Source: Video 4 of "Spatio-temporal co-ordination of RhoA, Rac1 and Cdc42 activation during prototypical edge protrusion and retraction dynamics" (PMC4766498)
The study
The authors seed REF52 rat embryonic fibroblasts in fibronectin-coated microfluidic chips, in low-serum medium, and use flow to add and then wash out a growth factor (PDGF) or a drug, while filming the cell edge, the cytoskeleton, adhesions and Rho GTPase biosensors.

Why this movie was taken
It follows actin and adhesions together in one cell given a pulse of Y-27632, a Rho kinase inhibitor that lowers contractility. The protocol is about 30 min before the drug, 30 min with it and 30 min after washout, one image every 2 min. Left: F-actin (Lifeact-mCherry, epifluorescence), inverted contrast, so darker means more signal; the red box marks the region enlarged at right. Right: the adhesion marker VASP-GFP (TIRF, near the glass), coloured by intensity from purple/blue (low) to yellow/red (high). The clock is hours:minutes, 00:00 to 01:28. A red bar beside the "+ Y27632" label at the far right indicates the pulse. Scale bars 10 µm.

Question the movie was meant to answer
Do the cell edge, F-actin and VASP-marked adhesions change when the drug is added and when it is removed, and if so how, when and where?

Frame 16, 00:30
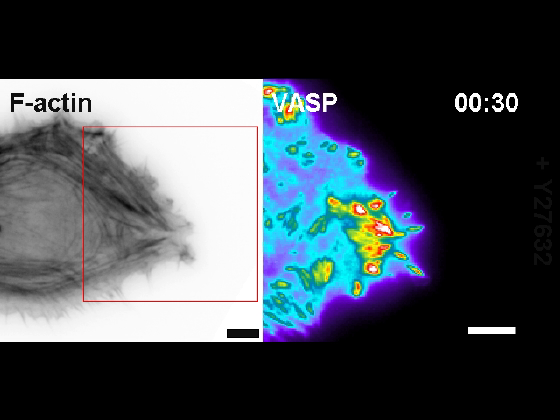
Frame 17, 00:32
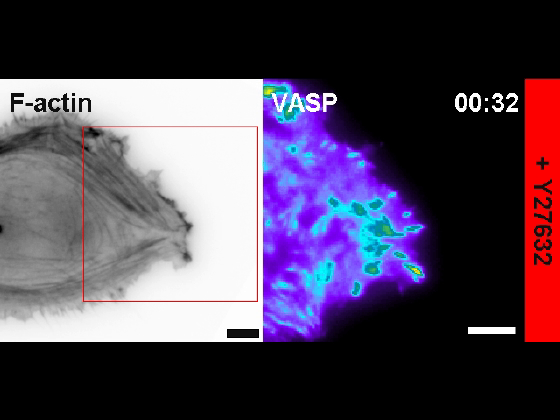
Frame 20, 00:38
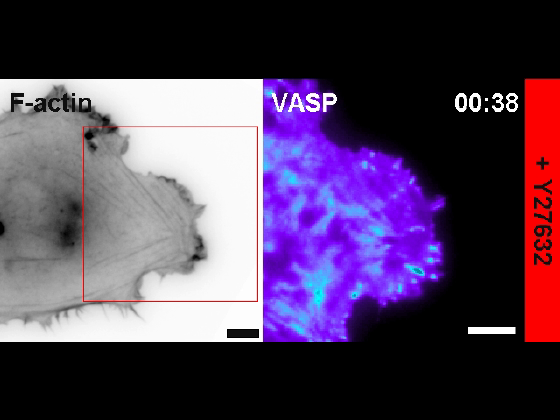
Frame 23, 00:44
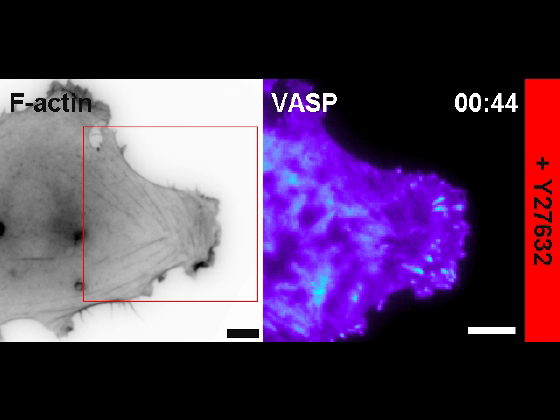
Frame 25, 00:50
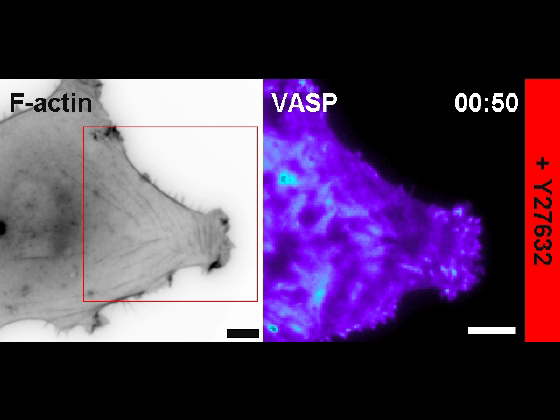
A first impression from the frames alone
One adhesion born just before the drug seems to persist through the whole pulse and become a main anchor after washout. Seen: the lowest of the young front adhesions (visible by 00:28) is the best VASP retainer at 00:32-00:34. A dim elongated streak can then be followed in nearly the same place through the sampled drug frames. By eye it drifts rearward only a few micrometres, while the edge first passes beyond it and later withdraws back towards it. At 01:04-01:08 it lies at the inner end of the lower neck row, and from 01:14 it brightens and enlarges into one of the strongest anchors. The notes describe a thinning older adhesion and a brightening neck adhesion without linking them. Inference: an adhesion can keep a VASP-poor but oriented core without ROCK's share of tension, and this core may be reloaded rather than rebuilt. If so, the post-washout front is partly set by what formed in the last minutes before inhibition.

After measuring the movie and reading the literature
One adhesion outlasts the drug and regrows
In one cell, an attachment to the glass that appeared about two minutes before a contractility-blocking drug could be followed as a dim streak through the half-hour treatment, and after washout its inner end slid inward and grew into one of the stronger attachments.

The deciding test, VASP together with a plaque or integrin marker through the drug, cannot be run on this movie. What follows concerns one streak in one cell.

When ROCK is inhibited, focal adhesions lose most of their VASP. The first reader thought one young front adhesion survived the half-hour pulse and became a main anchor. The observation holds. The adhesion is absent at 00:26 and present at 00:28, and has the highest contrast of any segment at 00:32-00:36. It then dims strongly on an ordinal scale, with negligible stage drift. Frame-to-frame mask overlap links it from frame 16 to 44, and linking back from the 01:20 anchor returns to frame 15 under both linking rules; displaced masks do as well in 6-8% of trials. The footprint stays 67-75% in place in the sampled drug frames while the edge moves about 9 um past it and later returns. However, 5 of 16 linker settings, all at stricter thresholds, lose the streak at frames 27-34.

Identity is less clear than persistence. From 00:42 the streak has an outer head and a new inner peak. The inner peak, weak late in the pulse, brightens and slides inward after washout; the outer head is gone by 01:10, and by 01:20 nothing overlaps the pre-drug footprint. A new adhesion born against the inner end is a serious rival (about 25%). Reloading of one connected remnant remains the better reading (about 65%). A VASP-poor core is inferred, not seen.

The wider claim, that the recovered front is set by what formed just before the drug, came out against: only 1-2 of the 12 strongest segments at 01:20 link back to before the drug, and only 1-2 of 9 young adhesions, like 1-2 of 13 older ones, are kept to the end. The numbers cannot test whether youth matters. No other movie pairs Y-27632 with an adhesion marker; the PDGF movie is no test.

The core idea is the authors' own: citing this movie, they write that focal adhesions re-form from 'remnant adhesion templates'. Figs 1, 2, 5, 6, S1 and S2 were viewed; none gives this lineage. PMC3767655 makes a VASP-poor peripheral remnant expected, since VASP and zyxin leave first and peripheral adhesions last longer.

What is left as new is small: in this one streak, the inner end rather than the original head becomes the anchor.

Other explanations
1. A new adhesion forms inward of and touching the old one during the drug; the old head dies and the new one becomes the anchor. About 25%. For: two peaks from f22, outer head gone by f35, strict tracker stops at f22-24. Against: at f17-21 the streak already reaches inward to about 0 um, where the inner peak later appears. VASP alone cannot separate elongation from abutting birth.
2. Linking artefact across the dimmest frames. About 8%. For: loss at strict thresholds, a 4 min gap. Against: 6-8% nulls, agreement of both linking rules back to f15, continuous oriented kymograph.
3. TIRF height, focus or membrane fold. About 2%. For: the whole VASP panel dims at drug onset. Against: narrow, oriented and substrate-fixed; laser autofocus.
4. Youth protects. Untested in effect: 1-2 of 9 young and 1-2 of 13 older adhesions are kept to f44, far too few to separate. Being at the periphery is an equal reading, since peripheral adhesions dissociate more slowly under Y-27632.

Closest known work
PMC4766498 (source; opened in passages and figures): same cell and the same general conclusion, remnant templates. Left as new: the lineage of one streak and the fate of its two ends.
PMC3767655 (nearest other paper; opened in passages): Y-27632 in HeLa and REF52; VASP and zyxin leave first (tau 7-8 min), talin/paxillin/ILK about 16 min, FAK/vinculin/kindlin-2 25-28 min; central adhesions dissociate faster than peripheral; peripheral adhesions kept or formed under drug are largely devoid of VASP and zyxin; morphology recovers within 2 h of washout. Same: makes a VASP-poor peripheral remnant expected. Differs: no same-site refilling after washout in the passages read.
PMC3726642 (opened in passages): adhesions elongate along an actin bundle template; growth is little changed when tension falls 75%. Differs: no drug-pulse lineage in the passages read.
PMC6639384 (abstract only): about 40% of paxillin and vinculin stay bound over half an hour; VASP is mostly transient.

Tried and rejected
Single-peak tracking hops between the two peaks and loses the streak at f21-24; mask overlap and an oriented kymograph were used instead. Threshold sensitivity: 11 of 16 settings keep the streak, 10 of 16 keep the older neighbour at (108,188); at 3 SD the neighbour is lost at f19. My first draft used that neighbour as firm evidence that older adhesions also persist; without merging, its f40 position links back only to f20, so that is weakened. Stage drift excluded. Chance linking 6-8%. The linker does detect loss: sibling young adhesions at (137,175), (155,147) and (144,134) end at f18-22. Matching to the Fig. 2D inset: undecided. Bleaching or gain as part of the dimming: not separable in this 8-bit movie. Actin along the streak was not measured.

